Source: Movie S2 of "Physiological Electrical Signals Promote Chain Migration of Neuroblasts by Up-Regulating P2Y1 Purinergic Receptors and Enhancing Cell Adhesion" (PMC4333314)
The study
The authors measure the electrical field in mouse subventricular zone (SVZ) tissue, apply fields of similar strength to cultured mouse neurospheres and human SH-SY5Y neuroblastoma cells, and test how this affects neuroblast migration and cell-cell contact, and whether P2Y1 purinergic receptors are involved.

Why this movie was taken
It is the field-exposed half of a pair; Movie S1 is the no-field control. A neurosphere grown from adult C57BL/6J mouse SVZ cells sits on Matrigel in a shallow electrotaxis chamber at 37 °C. A field of 10 mV/mm is applied; the printed arrow runs from + (left) to − (right), so the cathode is on the right. Single panel, greyscale transmitted light that looks like phase contrast, no fluorescent marker. The methods give one image every 10 min and the experiment lasted about 5 h; no clock or scale bar is printed, so the exact time of each frame is unsure.

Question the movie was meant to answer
How do cells leave the neurosphere in the applied field: in which direction, with what shape, and separately or in contact with one another?

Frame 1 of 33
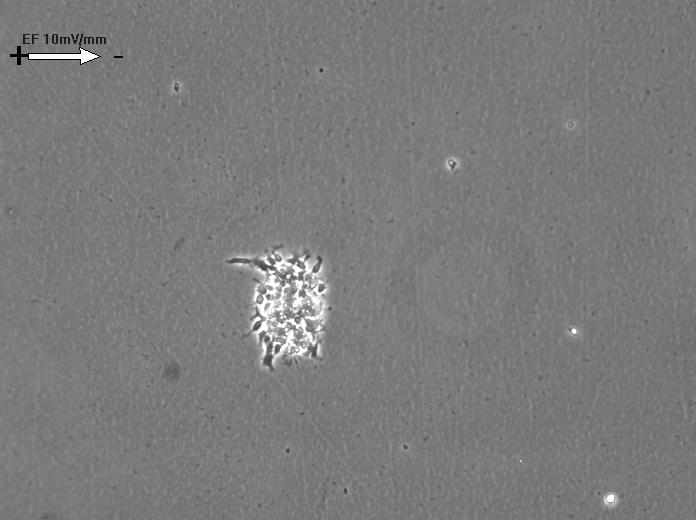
The neurosphere is a clonal-type aggregate of adult SVZ cells, expected to mix stem-like cells, proliferating progenitors and young neuroblasts, though phase contrast cannot tell them apart. In the brain, SVZ neuroblasts travel to the olfactory bulb as chains: each extends a leading process, pulls its nucleus and soma forward, and uses its neighbours as substrate. On Matrigel, whose laminin offers integrin attachment, cells normally crawl out of a sphere in all directions. The 10 mV/mm field adds a directional cue. It probably acts at the cell surface, by biasing membrane proteins or local signalling, and the study asks whether it steers neuroblasts and alters their contacts, with P2Y1 receptors, which sense extracellular nucleotides, as a candidate link.

At this point the sphere has attached and begun to loosen, but most cells are still held together. Its core remains thick and crowded, while rim cells have flattened enough to show individual bodies and short processes on several sides. The most advanced cell is slender and extends toward the anode, apparently still touching a second elongated cell behind it. Outgrowth therefore shows no cathodal bias yet; that early cell may have set its direction before the field could act.

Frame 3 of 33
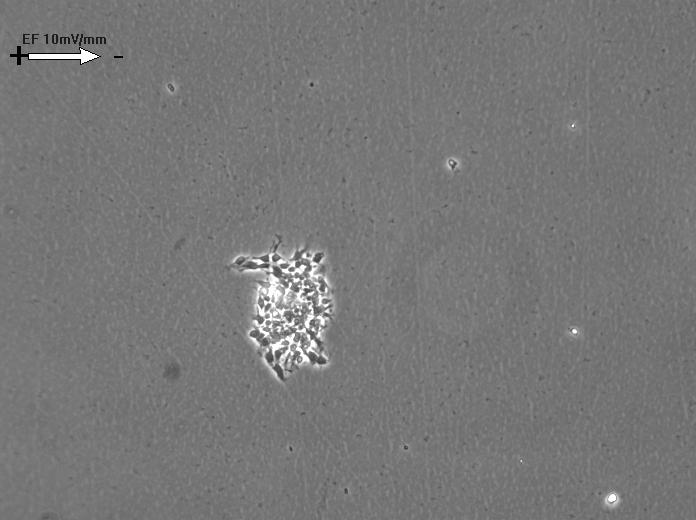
The sphere is spreading from a mound into a thinner sheet, as cells exchange cell-cell packing for grip on the Matrigel. More separate dark bodies now show in the formerly thick, bright core, so cells there have probably flattened or moved down onto the substrate.

The anodal outgrowth has stalled: its slender tip first blunted and now holds a rounder soma with only a short process, no further out than before. Cells behind it have closed up, making a short file of touching, elongated bodies. This looks like chain-style contact, though a brief pause between process extension and soma movement could look the same.

At the sphere's lower end, the leading cell has lengthened and swung its tip from straight outward to slightly cathodal. The cathodal rim has also crept out a little, while the anodal flank has hardly advanced. This may be an early field response, but a branched process extending perpendicular to the field shows that cells still explore other directions. No cell has clearly detached.

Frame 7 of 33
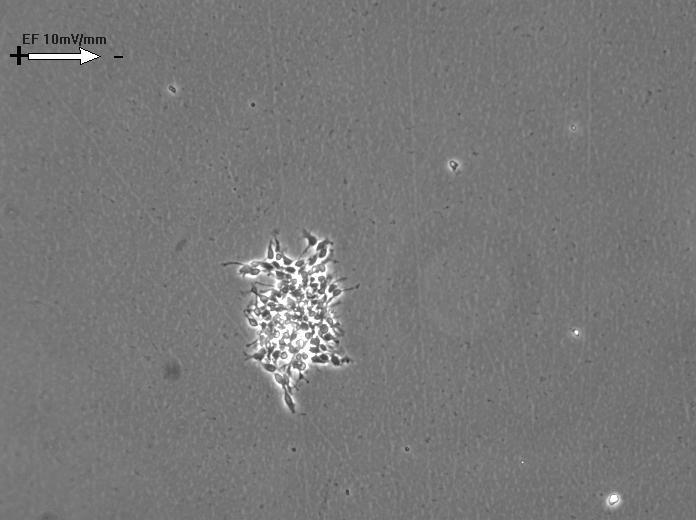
The neurosphere is still loosening on several sides, but its two flanks now behave differently. On the cathodal side, cells push out processes and their bodies follow: the cell at the lower cathodal corner has advanced with its soma, and higher up a spindle-shaped cell has sent a slender process well past the rim. On the anodal side, the file's leading soma has slipped back toward the sphere even as a thin process reaches further out, so protrusion there is not yet producing net travel. The field may be biasing which protrusions gain traction, but the evidence is thin, since the rest of the anodal flank has also grown processes and crept out slightly.

The lower leader has travelled mostly across the field and its tip has wavered, so its earlier cathodal swing was weak evidence of steering. It is now a bipolar spindle linked to touching cells behind, compatible with neuroblast-like chain movement. At the upper end, an exploratory process lengthened, then retracted. No cell has clearly detached.

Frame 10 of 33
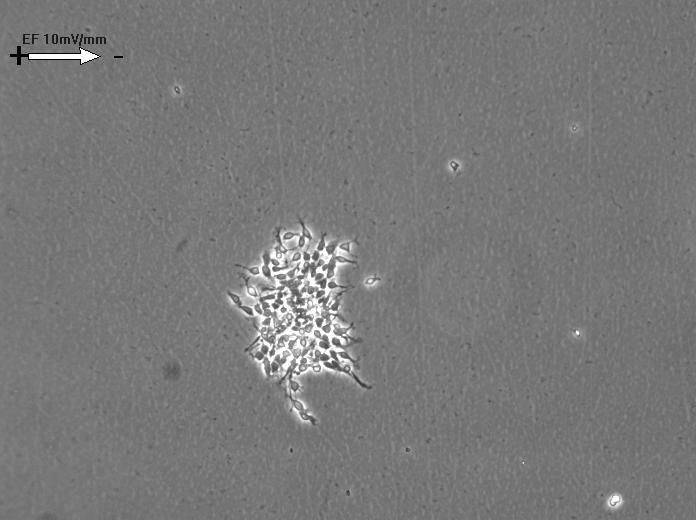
The neurosphere has released its first clearly detached cell, on the cathodal side. The spindle cell there first lengthened its leading process, then its soma moved into it while a thin tail still reached the sphere. By now the tail has let go and the soma sits about where the leading tip had been, compact and refractile, with a short process still pointing cathodally. This stepwise travel resembles the saltatory movement of neuroblasts elsewhere, probably actomyosin contraction pulling the soma forward once the leading process grips the laminin-rich Matrigel.

Other cells advance in contact. The lower outgrowth is now a chain of touching cells bending toward the cathode, and the lower cathodal-corner cell has stretched into a long slender form with its rear still against neighbours.

The upper anodal process lengthened, then partly retracted without carrying its soma outward, yet two elongated cells lower on that flank have moved toward the anode. Any field bias is therefore partial.

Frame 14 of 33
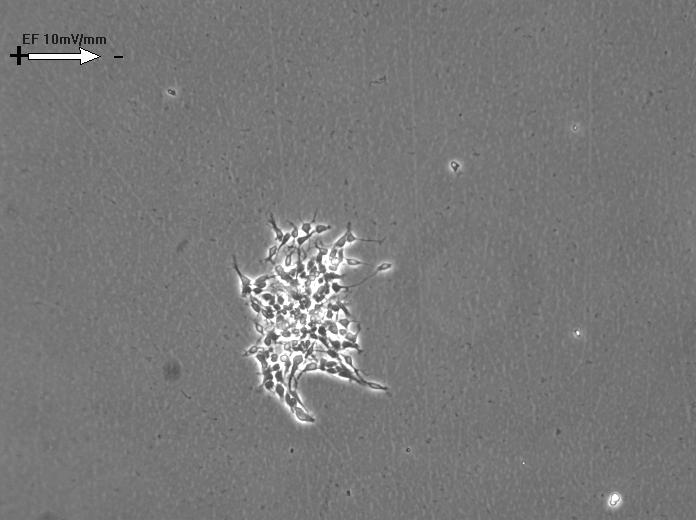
The neurosphere is now advancing mainly toward the cathode, with most cells staying in contact. The lower cathodal-corner cell has moved its soma forward into its stretched process, becoming a spindle, then largely paused while its followers lined up behind it as a touching chain. Above it, two upper rim cells point processes cathodally.

The first cell to leave has moved modestly further, about one soma length, but it is no longer isolated. A neighbour's process first reached toward it, then a different rim cell grew a thin strand across the gap and now touches its rear. Contact was therefore probably remade from the sphere's side, unless an older strand was too fine to see. Such contacts could let neuroblasts exchange adhesive or nucleotide signals, though the movie cannot test that.

The anodal flank gained nothing: where its leading cell had been, a rounded, refractile cell appeared for about two frames, then a flattened cell took its place with no division visible, which fits retraction and re-attachment better than mitosis. A nearby cell now extends mostly across the field. The lower chain has thickened as followers closed up, but its tip has stalled.

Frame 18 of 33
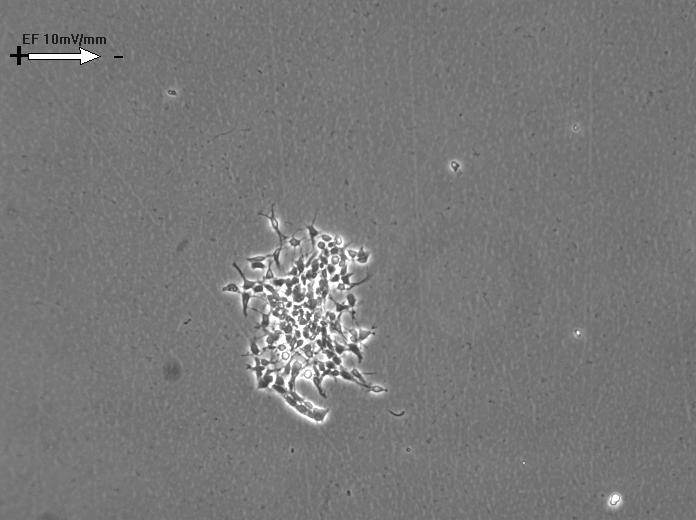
The neurosphere's furthest cathodal reach has not been sustained, because contact between cells now seems to be overriding individual escape. The cell that travelled furthest toward the cathode reversed, rounded up and joined neighbours at the upper cathodal rim. The strand that had linked it to another rim cell stayed behind as that cell's process, then shortened. Tension through such contacts could have pulled it back, but loss of Matrigel grip or attraction to its neighbours would look similar.

The lower chain shows the clearest cathodal turn: its cells lie side by side in a compact bundle that bends toward the cathode, while its front changed from pointed to broad. The lower cathodal-corner cell wavered its process but its soma gained no ground.

The anodal flank is active again. One soma moved out past the rim while still touching a branched cell, and upper cells spread apart into a loose network. The main body meanwhile widened slightly on both flanks, so the cells that stayed packed kept spreading even as the outermost cathodal cell gave up its lead. Two rounded, refractile cells low in the sphere may be preparing to divide, though no division is visible.

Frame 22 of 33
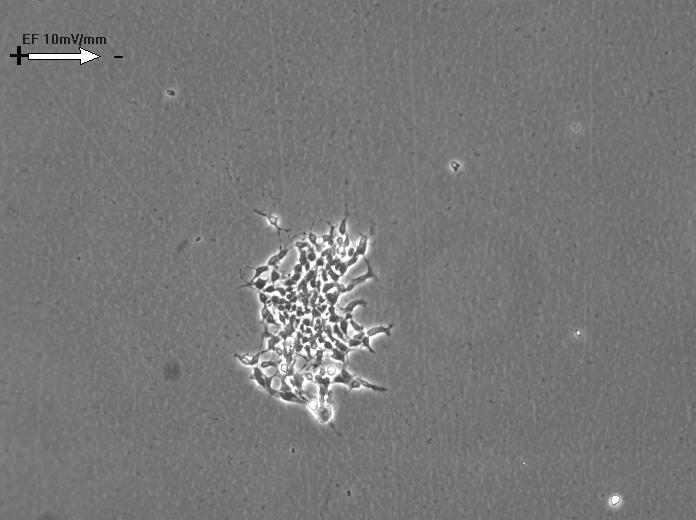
The neurosphere is rearranging its contacts more than exporting cells, though the cathodal flank is gaining again. There, a mid-flank cell has sent its process and body further out, and the rounded upper cells have re-elongated, pointing partly across the field. The lower-corner process has held its reach while its soma fell back beside a neighbour.

The lower bundle met a second process descending from the sphere. The two joined at their tips, then the bundle loosened and a rounded cluster formed at the junction. The bundle's cathodal bend may therefore partly reflect attraction to neighbours rather than the field.

On the anodal flank, the advanced soma and its branched partner retracted, while a lower cell extended anodally. An upper cell's tether thinned to a beaded thread, probably stretched by tension, but it can still be followed, with faint stretches, to a cell at the sphere's shoulder. The same cell has grown a second rear process toward an upper-rim cell, so it remains tethered and may be exchanging one contact for another.

One rounded cell low in the sphere elongated, then gave way to smaller paired bodies, suggesting division, although chromosomes are not visible.

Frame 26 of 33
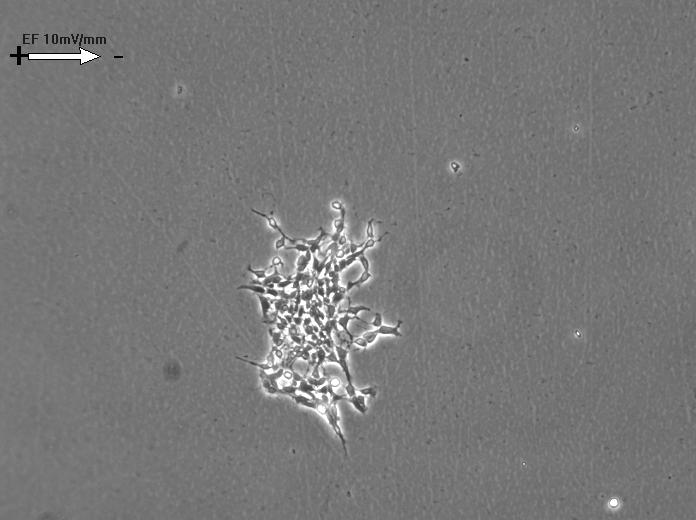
The neurosphere keeps reaching outward but stays connected, as cells trade one contact for another. The upper anodal cell's rear process reached an upper-rim cell and thickened into a firm link, and only then did its old beaded thread disappear, so it was not seen free. A small cell near the shoulder has since left its neighbours and now hangs from this new link.

Net cathodal gain is now limited mainly to the mid-flank, where the leader advanced with a broadened, forked tip while touching cells followed, resembling a short chain. The long lower-corner process, by contrast, shortened and blunted. Its cells shifted across the field into a compact group, joined to the sphere by a stretched cell that reached down to them, so a neighbour's contact may have competed with the field.

The lower rounded cluster re-spread into a spindle with a long process, mostly across the field. The lower anodal cell first extended, then its soma fell back, leaving a thin process.

Some low, refractile cells have stayed round without visibly dividing, which makes poor adhesion or cell death as plausible as mitosis.

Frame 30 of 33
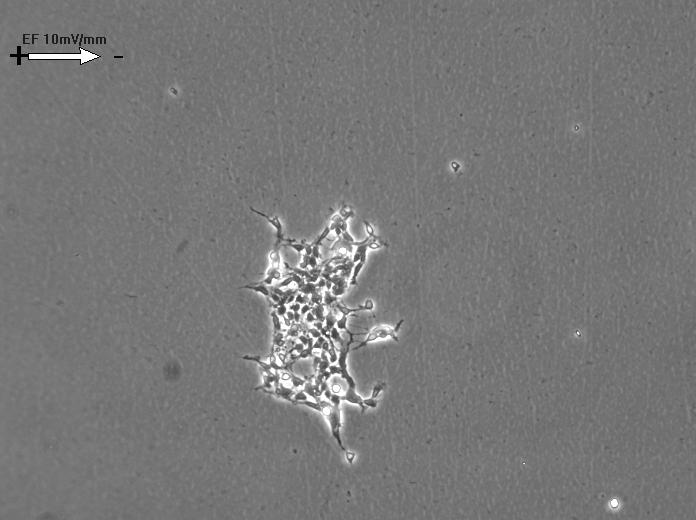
The neurosphere is moving cell bodies along processes already laid down, while its outer reach grows little. At the lower end, a soma entered the long process, slid stepwise to its tip and became compact there, with a thin trailing link to the cells behind. This is the clearest process-then-soma movement so far, but it ran mostly across the field, only slightly cathodally.

On the cathodal mid-flank, the follower drew up alongside the leader, making a tight spindle-shaped pair whose tip gained almost nothing and whose rear is held by fine strands. A neighbour that had touched the leader let go of it and rounded up at the end of a process that another rim cell had already extended, so it probably swapped partners rather than leaving alone. The lower-corner group sent a cell cathodally again, but only a short way.

The upper anodal outgrowth gained a second link, a column of elongated cells reaching down to the sphere's shoulder. Somata then slid back along it and rounded up at the shoulder, leaving only a faint connection above them, while the finer bridge to the upper rim persisted. Contacts can therefore serve as tracks for return as well as exit. Several low, round cells still have not divided, which weakens mitosis as their explanation.

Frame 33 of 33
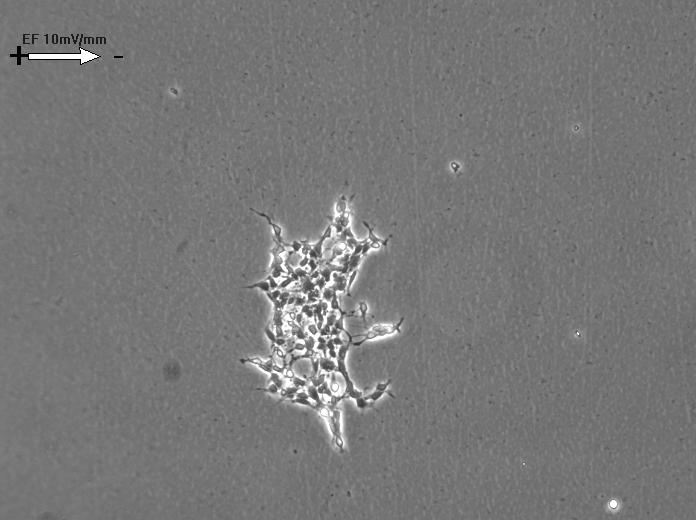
The neurosphere ends the movie as a connected network whose cathodal bias shows mainly in touching groups, while lone excursions tend to be undone. At the lower-corner outgrowth, cells that had been bunched and curled across the field straighten into a short, contacting chain that gains a little cathodally behind a branched tip. The mid-flank pair holds its reach, still tethered by strands.

The lower soma that had slid outward re-elongates and is drawn back toward the sphere as its thin link shortens, so that journey was partly reversed, probably by contraction outweighing Matrigel grip. The stalked round cell loses visible continuity with its stalk and lies close by; it may be free, or held by a strand too fine to see.

On the anodal shoulder, a stretched cell bridges to the upper outgrowth, closing a loop of contacts. Small bodies also move into the lower anodal process, and the apex extends across the field. Steering is therefore modest and mixed, and attributing it to the field needs the no-field control; P2Y1 involvement remains untested here.

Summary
The neurosphere spreads as cells grip the Matrigel, push out processes, pull their somata along and keep or remake contact with neighbours. Times assume 10 min per frame. At the start, cells are packed, and the longest outgrowth already points anodally. By about 1 h (frame 7), the core has loosened and spindle cells advance cathodally and across the field. At about 1.5 h (frame 10), one cathodal cell travels out; a rim cell's process reaches it (frame 14), and by about 2.8 h (frame 18) it has rejoined the rim, while a lower bundle bends cathodally. By about 4.2 h (frame 26), cathodal reach centres on a mid-flank group, and some anodal cells have withdrawn. At about 5.3 h (frame 33), the cells form a connected network with internal gaps. From first to last frame, the cathodal front gained about two thirds of the starting sphere width, anodal reach fell by about a tenth of it, and both ends extended across the field. Contraction and cell-cell adhesion probably limited escape.

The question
Partly answered. Cells left on several sides, but net gain along the field axis was cathodal (frames 1, 18 and 33), with comparable outgrowth across the field. Advancing cells were mostly spindle-shaped with a leading process, sometimes branched, and somata often followed in steps (frames 7–10 and 26–30). They travelled mainly in contact, as short chains, bundles or pairs (frames 14, 18, 26 and 33). The one clear solo excursion (frame 10) was reversed by frame 18; a second, uncertain separation appears in frames 32–33. In the no-field control (Movie S1), every side moved outward, cells became branched and widely spaced, and at least five ended apart from the network, so staying in contact is the clearest difference here. The control also spread unevenly and its centre shifted, so a shifted centre alone does not prove steering; withdrawal of the anodal side, absent there, is better evidence. With one sphere each, cause remains unproven. Cell identity and P2Y1 involvement are untested in this movie. Adult neural precursors from this region did migrate strongly to the cathode in other work, but at 250 mV/mm, 25 times this field (PMC3166127).

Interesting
1. The anodal rim of the main cell mass withdraws, mostly after frame 18, while the cathodal rim advances, shifting the mass by far more than the slight drift of surrounding debris. The field may weaken anodal adhesion, or cathodal traction may pull the group. The shift is fairly sure, its cause unsure. Test with traction-force imaging, field reversal and many spheres.

2. Cells trade contacts and return along them. The upper anodal cell gained a new link before its old thread vanished (frames 22–25), and somata slid to the shoulder along a second link (frames 27–30). Tethers may store tension or guide return. The return is fairly sure, the mechanism speculative. Test by laser-cutting tethers, inhibiting myosin II or blocking adhesion, with membrane labelling.

3. Outgrowth across the field rivals cathodal outgrowth. This could reflect cells aligning perpendicular to the field, as reported for processes of differentiated, mainly astrocytic cells in a much stronger field (PMC3166127), the sphere's elongated starting shape, or guidance by faint striations in the substrate running the same way. The extension is sure; the striations may not be physical. Test by rotating the field relative to the substrate, using round spheres and imaging the Matrigel surface.

